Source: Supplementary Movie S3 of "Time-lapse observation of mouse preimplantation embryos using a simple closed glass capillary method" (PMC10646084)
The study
The authors seal mouse embryos in medium inside a glass capillary, warm it on a thermoplate on an ordinary microscope without a CO2 incubator, and photograph the embryos at intervals. They compare this with a dedicated live-cell imaging machine.

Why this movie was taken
It is the fluorescence test of the capillary method. Oocytes from ICR mice were injected with mRNA for histone H2B-mCherry (red, marks chromatin), left at least 2 h to make the protein, then fertilised by injecting a sperm head (ICSI). Three embryos are in view in a single panel, red fluorescence merged on grey bright field. Widefield inverted microscope with a mercury lamp; one picture every 30 min, in an experiment running from just after sperm injection to 24 h. Bright-field and red pictures were taken 5 min apart. Scale bar 100 µm. No clock is printed, so the exact times of the first and last frames are unsure.

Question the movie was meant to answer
Can chromatin be followed by fluorescence in embryos kept in a sealed capillary, and what do the red signal and the embryos do over the first day?

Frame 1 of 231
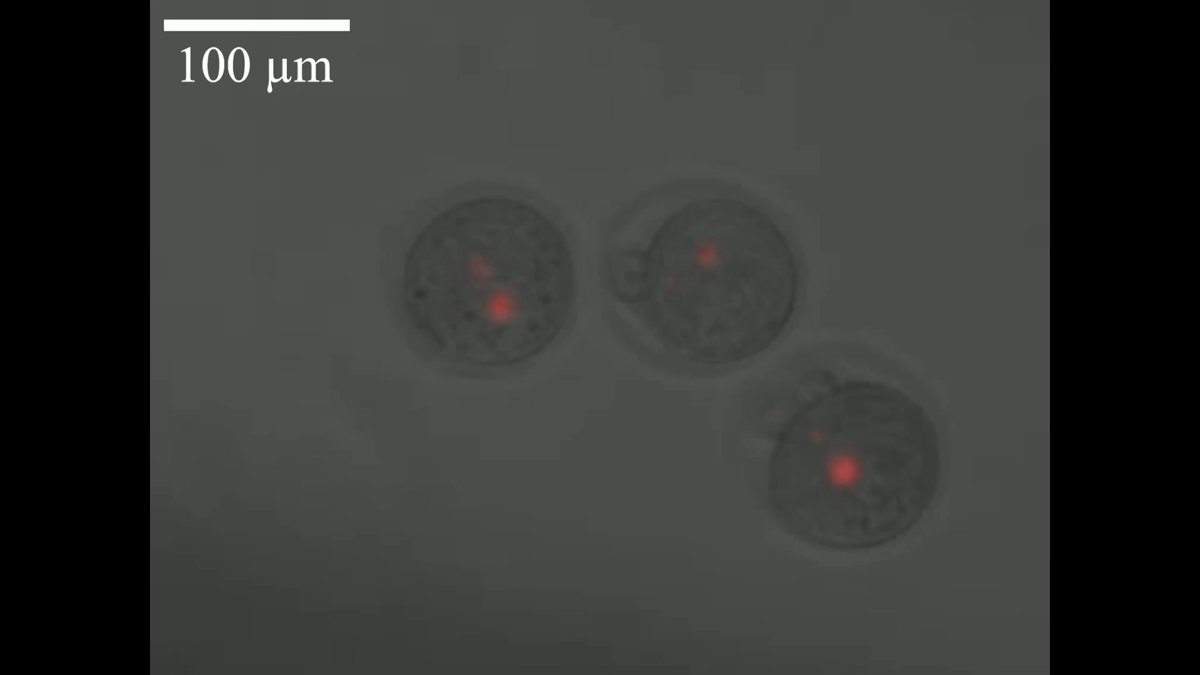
Each of these three cells is a mouse one-cell embryo, a large egg about 80–90 µm across inside its zona pellucida, living on maternal mRNA and protein. Sperm-head injection normally triggers calcium oscillations that release the egg from metaphase II. The egg then expels half its chromatids in a second polar body, and the maternal and sperm chromatin form separate pronuclei, replicate and meet on the first spindle. H2B-mCherry made from the injected mRNA joins nucleosomes, so the movie tests whether this sequence can be followed, and completed, in a sealed capillary.

All three embryos already hold two separate H2B-mCherry masses inside an undivided cytoplasm, one brighter than the other, which fits paternal and maternal chromatin forming pronuclei. The brighter mass is probably paternal: sperm DNA exchanges protamines for egg-supplied histones, so it should take up much tagged H2B. The dimmer mass lies nearer the polar-body side in two embryos, as expected of maternal chromatin, although differences in focal depth could also alter brightness. The middle embryo has a clear polar body, and a faint signal beside the lower one probably marks polar-body chromatin. Activation therefore seems under way, and the first image was probably taken some hours after injection.

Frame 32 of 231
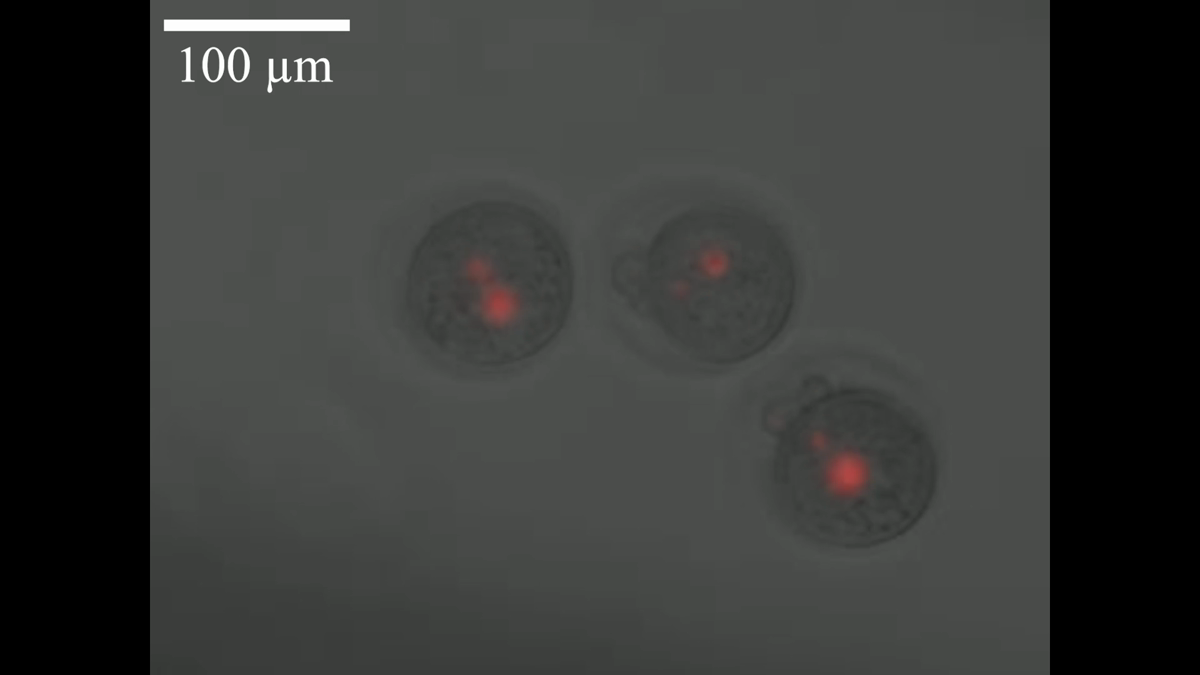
The pronuclei are swelling and filling with tagged histone as interphase proceeds. In all three embryos the H2B-mCherry masses widen while the cytoplasm stays undivided, and total signal rises by roughly 60–80% over about two hours, if pictures are 30 minutes apart. Pronuclei grow by importing protein and adding membrane as their chromatin decondenses, so new H2B is probably still being translated from the injected mRNA and imported. H2B signal cannot show how much has joined nucleosomes, or by itself show S phase.

In the middle embryo, the larger pronucleus has a small dark body near its centre in bright field, perhaps a nucleolus precursor body, a dense protein sphere without DNA. H2B-mCherry does not dip there but peaks, so the signal probably comes from chromatin gathered around or over it, blurred by widefield optics. The brighter mass remains the larger in each embryo, which supports its paternal identity, since the paternal pronucleus usually outgrows the maternal one. The left embryo's pronuclei now nearly touch because they have enlarged: the centres in each pair stay about 23–24 µm apart, so migration is not apparent. Two small bodies beside the lower embryo are sharper, one with faint H2B-mCherry, which supports polar-body chromatin, although focus has shifted somewhat.

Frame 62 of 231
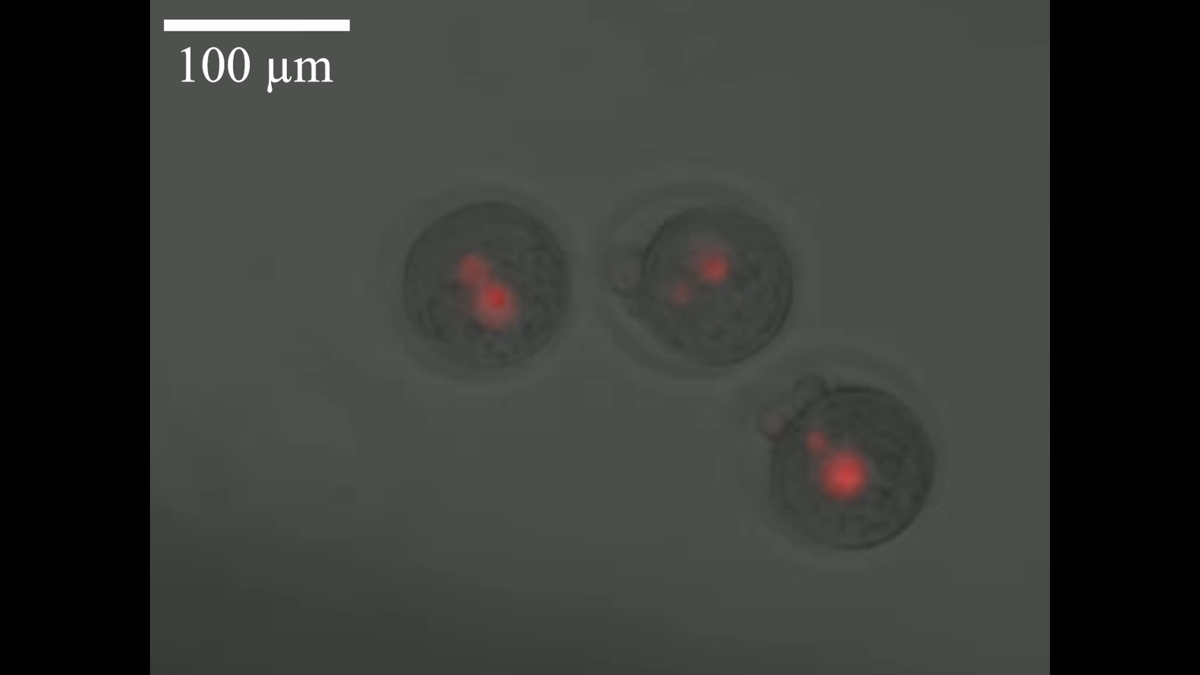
The zygotes are still in interphase: each keeps two separate pronuclei in an undivided cytoplasm, and H2B-mCherry continues to rise in both. The dimmer, probably maternal, pronucleus gains proportionately more, by about a third to a half in all three embryos, while the brighter one gains less in peak signal but keeps widening. New tagged histone is probably still being translated from the injected mRNA, imported and partly built into chromatin, and DNA replication would add more sites for it. A shift in focal depth could explain part of the rise.

In the left embryo the larger pronucleus shows a bright core within a fainter halo, perhaps chromatin gathered around a nucleolus precursor body, with looser chromatin or free nuclear histone around it. The left pair now touch or overlap in projection because they have grown; the centres in all three pairs stay about 22–26 µm apart, within a couple of micrometres of before. In mouse zygotes actin and microtubules draw pronuclei inward [PMC7864974], but here no such movement is apparent, so it may already have finished. No pronucleus has broken down or condensed into chromosomes, so mitosis has not begun.

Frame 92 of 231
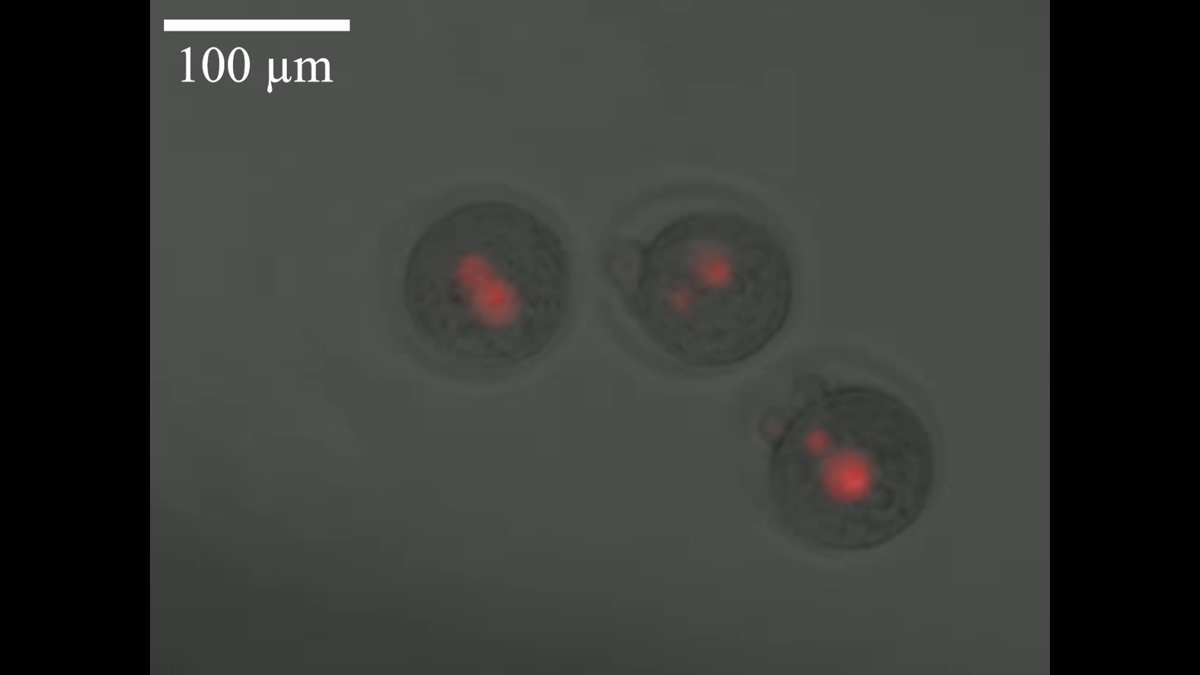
All three zygotes remain in interphase, with two distinct pronuclei in an undivided cytoplasm, and the smaller, probably maternal, pronucleus continues to gain H2B-mCherry. The gain is shared but slower than before: about a third in the middle and lower embryos, and less in the left one, where overlap with its partner makes it hard to judge. With a picture every 30 minutes this interval is about two and a half hours. Mouse zygotes replicate their DNA during the pronuclear stage, so new nucleosomes could be adding tagged histone, but H2B signal cannot separate this from ongoing import.

The left embryo's pronuclei overlap in projection, yet the other two pairs have not drawn closer and lie, if anything, 2–3 µm further apart, so swelling explains this contact better than general migration does. The larger pronuclei keep a compact bright region within a fainter halo. A nucleolus precursor body should itself be poor in H2B, so if it contributes, the signal must come from chromatin around it, blurred by widefield optics. No chromosome condensation is visible.

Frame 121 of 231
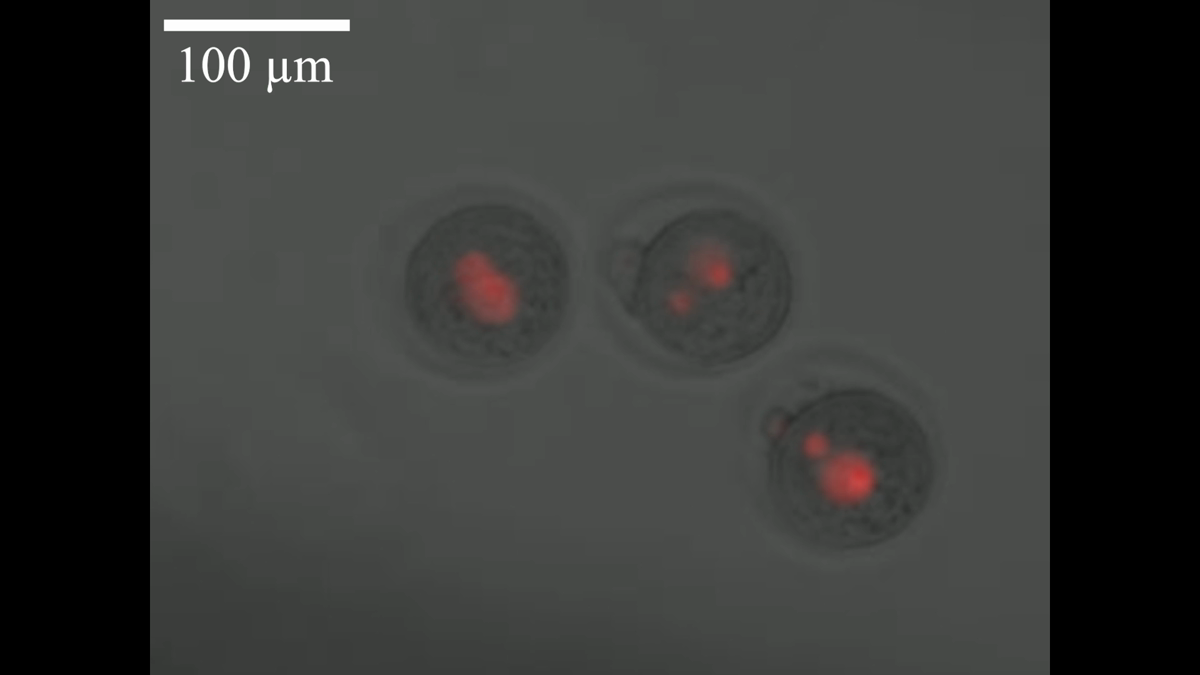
The zygotes are still in interphase, and the main visible change is in the left embryo, where H2B-mCherry is now spread more evenly through the larger pronucleus. Its compact bright core has faded into the surrounding signal, the dark central body seen in bright field has gone too, and its partner overlaps it so broadly that the pair look like one two-lobed body. This happened within one picture step, so it could be chromatin rearranging around nucleolus precursor bodies, perhaps as mitosis approaches, or a small rotation or focus change. It is probably not fusion: mouse pronuclei normally stay separate until their envelopes break down at mitosis.

The other two embryos change little. Their larger pronuclei keep an off-centre bright region in the same place, which suggests a lasting chromatin-rich domain within more diffuse histone. The smaller pronuclei still gain H2B-mCherry, by nearly a third in the middle embryo and only about an eighth in the lower one, and total signal per embryo now rises by only about 10–15%, so tagged-histone loading is slowing. With a picture every 30 minutes, about nine and a half hours have passed since the first image; these zygotes are probably in late S or G2, but no condensed chromosomes are visible.

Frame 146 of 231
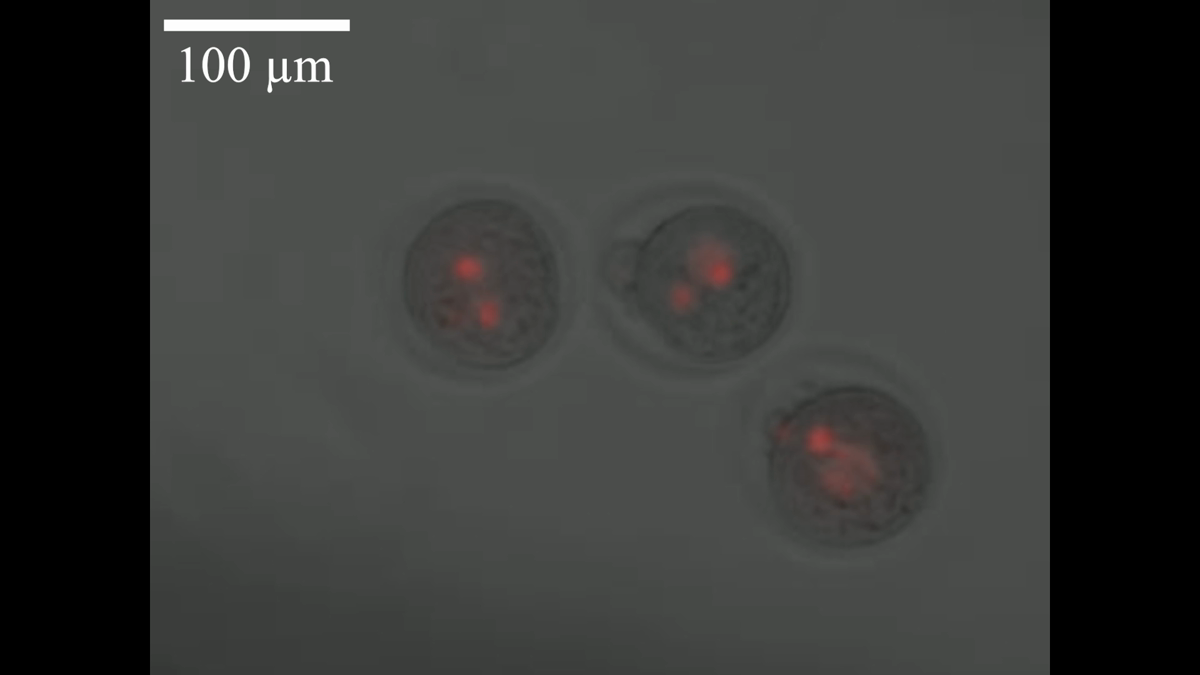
The left zygote has entered its first mitosis and reached anaphase, ending the long interphase. Its overlapping pronuclei gave way to one compact H2B-mCherry mass while a faint haze spread through the cytoplasm, as expected when envelopes break down, free histone escapes and chromosomes gather on the spindle. That mass has now become two, about 28 µm apart, and the cell has lengthened along the same axis, but no cleavage furrow is clear. With a picture every 30 minutes this took about an hour and a half, close to the roughly 1.6–1.9 h from breakdown to anaphase measured in other mouse zygotes [PMC5575289]. A faint patch beside one set predates separation, so it may be a polar body or stray chromatin rather than an anaphase laggard.

The lower zygote has just followed: its larger pronucleus has abruptly dimmed and lost its outline as the cytoplasm brightened. In both embryos the signal in and around the chromatin fell by about 40% at breakdown, whereas condensation alone should conserve it, so much of the pronuclear H2B-mCherry was probably unbound. The lower zygote's smaller mass stays compact, either condensed chromosomes or a still-intact pronucleus. The middle zygote remains in interphase, so each embryo keeps its own timing.

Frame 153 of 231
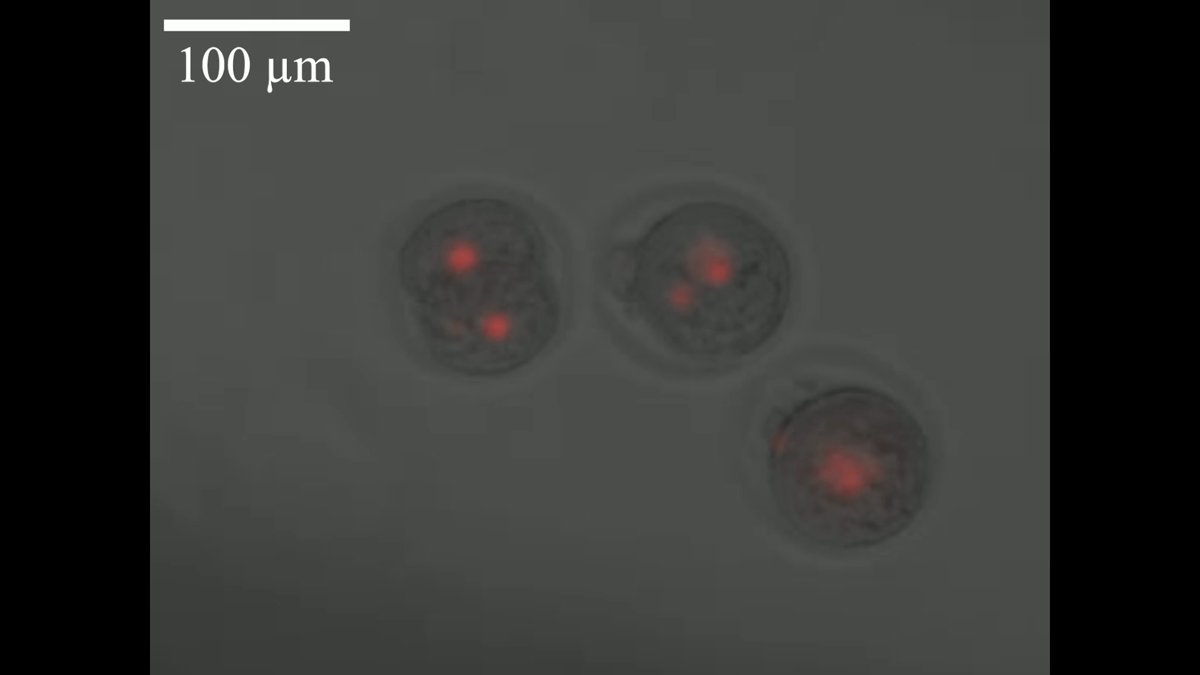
The left zygote is now dividing its cytoplasm, becoming a two-cell embryo: within one picture step, about 30 minutes, notches have opened on both flanks between its chromosome sets. The anaphase spindle probably positioned the actomyosin ring that pinches the cell here. The sets have moved from about 28 to 41 µm apart, one in each future blastomere, and both look rounder and brighter, perhaps as nuclei begin to reform. Whether the furrow has sealed cannot be judged. The faint H2B-mCherry patch stays beside one set, so it still looks like a polar body or stray chromatin.

In the lower zygote, the compact smaller mass has left its place near the cortex, and one central mass has formed, so both parental genomes are probably gathering for the first metaphase. In mouse zygotes, each genome first builds its own spindle before the two align, but this image cannot resolve that. The middle zygote keeps both pronuclei, still in interphase.

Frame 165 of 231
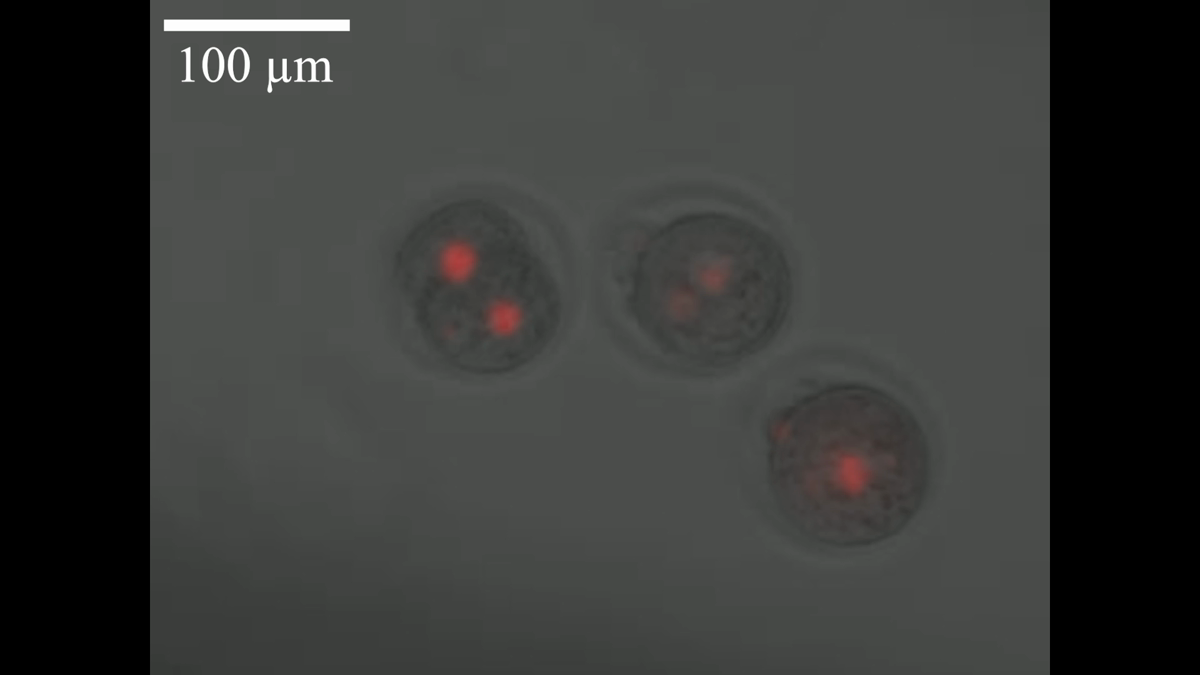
The left embryo has left mitosis and is rebuilding a nucleus in each blastomere. Both H2B-mCherry masses have grown rounder and brighter while the cytoplasmic haze has cleared. This is expected when new nuclear envelopes seal and resume import, drawing free histone back in as chromatin decondenses. It also supports the earlier reading that breakdown had released unbound histone. The blastomeres keep one main nucleus each, and the faint extra patch has shrunk but not joined them.

The lower zygote is still in its first mitosis: its central mass has tightened into a compact body, consistent with chromosomes congressing on the spindle, while its cytoplasm stays hazy. A faint H2B-mCherry patch lies about 20 µm to one side of the mass, perhaps chromosomes that have not congressed, although uneven haze could look similar. With a picture every 30 minutes, this took an hour without visible separation, unsurprising for the long first mitosis of mouse zygotes.

The middle zygote has just begun envelope breakdown. At the last picture step both pronuclei dimmed and blurred, losing more than half their signal, while its cytoplasm brightened slightly but evenly. Spread of histone through the cell argues against a rotation or focus change alone.

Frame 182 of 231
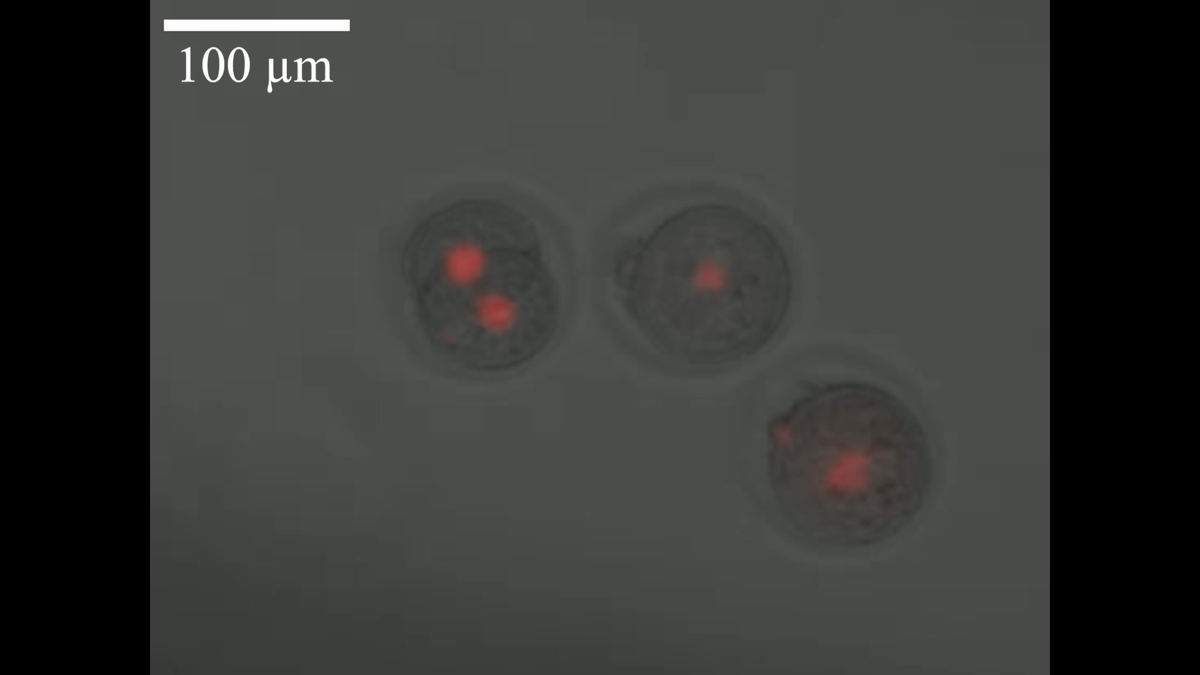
The middle zygote is now in its first mitosis: its two dimmed pronuclei have given way to one central H2B-mCherry mass, at first irregular, then more compact. Its chromosomes are probably congressing on the spindle. Its cytoplasmic haze is much fainter than the lower zygote's, as expected because its pronuclei had held well under half as much tagged histone.

The lower zygote's mass stayed compact, then broadened and became uneven at the latest picture step. This could be early anaphase, a spindle seen from another angle or chromosomes scattering, but no two sets or furrow are clear. Faint H2B-mCherry patches lie roughly 22 µm to either side of it, perhaps uncongressed chromosomes, though they are only about twice as bright as the haze. With a picture every 30 minutes, it has spent about two and a half hours in mitosis, longer than the left embryo's hour and a half and than the 1.6–1.9 h typical of other mouse zygotes [PMC5575289], so a spindle-checkpoint delay is possible.

The left embryo's blastomeres now have clearer rounded outlines, supporting completed cytokinesis, and their nuclei have enlarged slightly as interphase import continues. The nuclei look closer, about 31 µm apart rather than 41, probably because the blastomeres have shifted to overlap in projection.

